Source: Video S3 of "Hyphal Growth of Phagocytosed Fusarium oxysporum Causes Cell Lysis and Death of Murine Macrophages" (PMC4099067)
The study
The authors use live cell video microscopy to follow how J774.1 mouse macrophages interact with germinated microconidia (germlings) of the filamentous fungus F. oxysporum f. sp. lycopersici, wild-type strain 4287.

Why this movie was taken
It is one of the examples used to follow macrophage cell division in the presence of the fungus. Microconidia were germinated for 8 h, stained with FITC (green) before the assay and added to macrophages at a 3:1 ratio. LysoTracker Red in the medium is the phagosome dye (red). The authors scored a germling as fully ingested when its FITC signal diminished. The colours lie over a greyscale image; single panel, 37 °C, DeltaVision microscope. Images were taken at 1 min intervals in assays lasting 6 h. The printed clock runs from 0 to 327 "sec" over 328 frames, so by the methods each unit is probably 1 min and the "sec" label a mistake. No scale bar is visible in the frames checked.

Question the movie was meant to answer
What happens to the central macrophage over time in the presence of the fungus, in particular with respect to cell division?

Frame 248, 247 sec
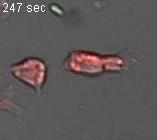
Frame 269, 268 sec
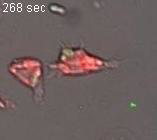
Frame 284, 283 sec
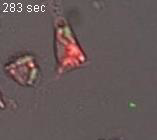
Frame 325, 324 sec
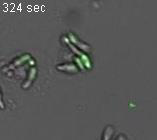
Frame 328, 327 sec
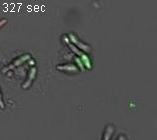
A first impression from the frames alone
FITC returns on some prey roughly half an hour before each daughter loses its acid compartments. Seen: FITC is visible on prey in the smaller daughter from about clock 250, and its LysoTracker collapses at 283-286. In the larger daughter a FITC-positive, LysoTracker-poor body appears at about 265, and collapse follows at 301-304. The delays are similar (about 33-39 clock units), although the sisters start about 15 units apart, and the rest of each cell stays LysoTracker-rich meanwhile. Known: fluorescein is brighter near neutral pH. Inference: single phagosomes may leak or neutralise first, as a local event that precedes and could predict whole-cell failure. This would place the first damage at the fungus-phagosome interface and not at the plasma membrane. Two cells, focus changes and prey moving into view limit confidence.

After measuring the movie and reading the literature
Single fungus compartments fail before, or without, macrophage death
Inside mouse macrophages that have swallowed Fusarium, the acid-dimmed green label on one fungal cell comes back while the rest of the cell stays acidic; in 9 of 11 cells timed the macrophage then collapsed, after anything from about 10 to 100 minutes, and in 2 it had not collapsed when filming ended.

The part of the finding that fails comes first. FITC return does not predict death at a fixed interval. Of 11 macrophages timed in two recordings, 9 collapsed afterwards, with lags from about 6-15 to about 100 min, and 2 had not collapsed when filming ended, one of them about 90 min later. Only 3 of the 9 lags are near half an hour.

The observation itself is real in both daughters. A swallowed germling goes dark within about three frames of uptake while free ones nearby stay green. In the smaller daughter, a fungal body along one margin turns from red towards green over clock 248-251: local red falls from 55 to 34 while the adjacent margin does not fall with it. In the larger daughter the step takes one frame, 6.3 to 30.1 at 265, with local red 79 to 55 and control red 126 to 123. Field focus and total green are steady. Both levels stay outside the earlier range until collapse, about 283-286 and 300-304, when other prey light up too. The lags, 34 and 35 min, match by what is probably chance.

The most telling extra cell is in S1, the parent field of S3. One internal body switches on between 234 and 236, with no free germling beside it, and the macrophage remains spread and red to 326. At the other extreme, a top cell lights up at 284-286 and loses its red almost at once.

Several measurements weaken the pH reading. Red loss at the bodies is partial, the regions were fixed rather than tracked, and bright-field matching drops to 0.63-0.82 soon after or at onset. Gain varies. Another S1 cell's green comes and goes with its shape, which shows that movement can mimic the effect. No z-stack, ratiometric label or damage reporter exists here, so neutralisation is inferred and a membrane tear is untested, as is any part in killing. Most heavily loaded cells die anyway.

The best reading is that single fungus-holding compartments lose acidity as local events separable from cell lysis. The paper notes FITC 'visible again' at 196 min in S2 and a lysis bubble at 230 min, but treats them as one stage; none of its six figures shows the gap. In Candida, hyphal growth is already known to rupture and neutralise single phagosomes without macrophage lysis (PMC6134096). What remains new is the Fusarium case and the rough, widely variable lag: modest, and of a known kind.

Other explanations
(1) Focus, rotation or prey moving into view, about 0.15. For: single plane, falling patch match at 251-255 and 265-269, and one S1 cell whose green comes and goes repeatedly from 168 to 324 as it rounds and moves. Against: flat field focus, body in place in the smaller cell at 244-249, reciprocal local red loss, one-frame step.
(2) Display gain, below 0.05 for 250 and 265. For: red gain clearly varies. Against: no field-wide green jump; onsets 15 min apart in one field.
(3) Fungus opens plasma membrane and phagosome together, about 0.1. For: the authors favour piercing and call FITC return part of rupture. Against: cells stay LysoTracker-rich with active ruffles for about 30 min, and one for 90 min. Needs an impermeant dye.
(4) Alkalinisation by the fungus with an intact phagosome, about 0.2. For: reported for Candida (PMC3953444, abstract). Against: the 1-3 min step favours a leak, not decisively.
(5) Newly ingested germling, below 0.05 for the daughters: no green germling nearby beforehand. Possible for one counted S1 cell, and the reason another S1 cell (148-172) was left out.

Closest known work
Nearest: PMC6134096 (opened passages), Westman 2018, Candida albicans in RAW macrophages. Same: FITC-based phagosomal pH; hyphal expansion ruptures single phagosomes and neutralises them, with brief flashes before irreversible breaks; neither kind of break was associated with macrophage lysis (under 10% of cells at 4 h). Differs: Candida, ratiometric, sulforhodamine B leak, no per-cell lag to lysis in the passages read.
Left as new: the same sequence seen in Fusarium, plus a rough lag in 11 cells.
PMC4324242 (opened passages): FITC plus LysoTracker 1-min imaging of J774.1 with Candida; no single-phagosome FITC return before lysis in passages read.
PMC10581180 (opened passages): phagolysosome integrity and macrophage survival, Candida.
PMC6199499, PMC3953444, PMC9538179: abstracts only; commentary on Westman, ammonia neutralisation by Candida, Cryptococcus phagosomal pH.
One Fusarium search returned no phagosome integrity study in this genus; that is a limited search.

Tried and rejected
Global gain or focus as cause of the two onsets: not supported. Fixed half-hour delay and prediction of death: rejected, see 11-cell count. Left out as ambiguous: yellow body at 134-176 in the smaller daughter (field-wide red change); S1 cell at 148-172 (fresh uptake likely); S1 upper-middle cell, green 222-230 (collapse time unclear); S1 cell at the top right whose green comes and goes and which is still present at 324 (movement and focus), which if real would be a further case of return without prompt death; S1 cells that engulfed green germlings late or escaping hyphae. S2 frame at clock 214 is corrupted. First plot attempt failed.

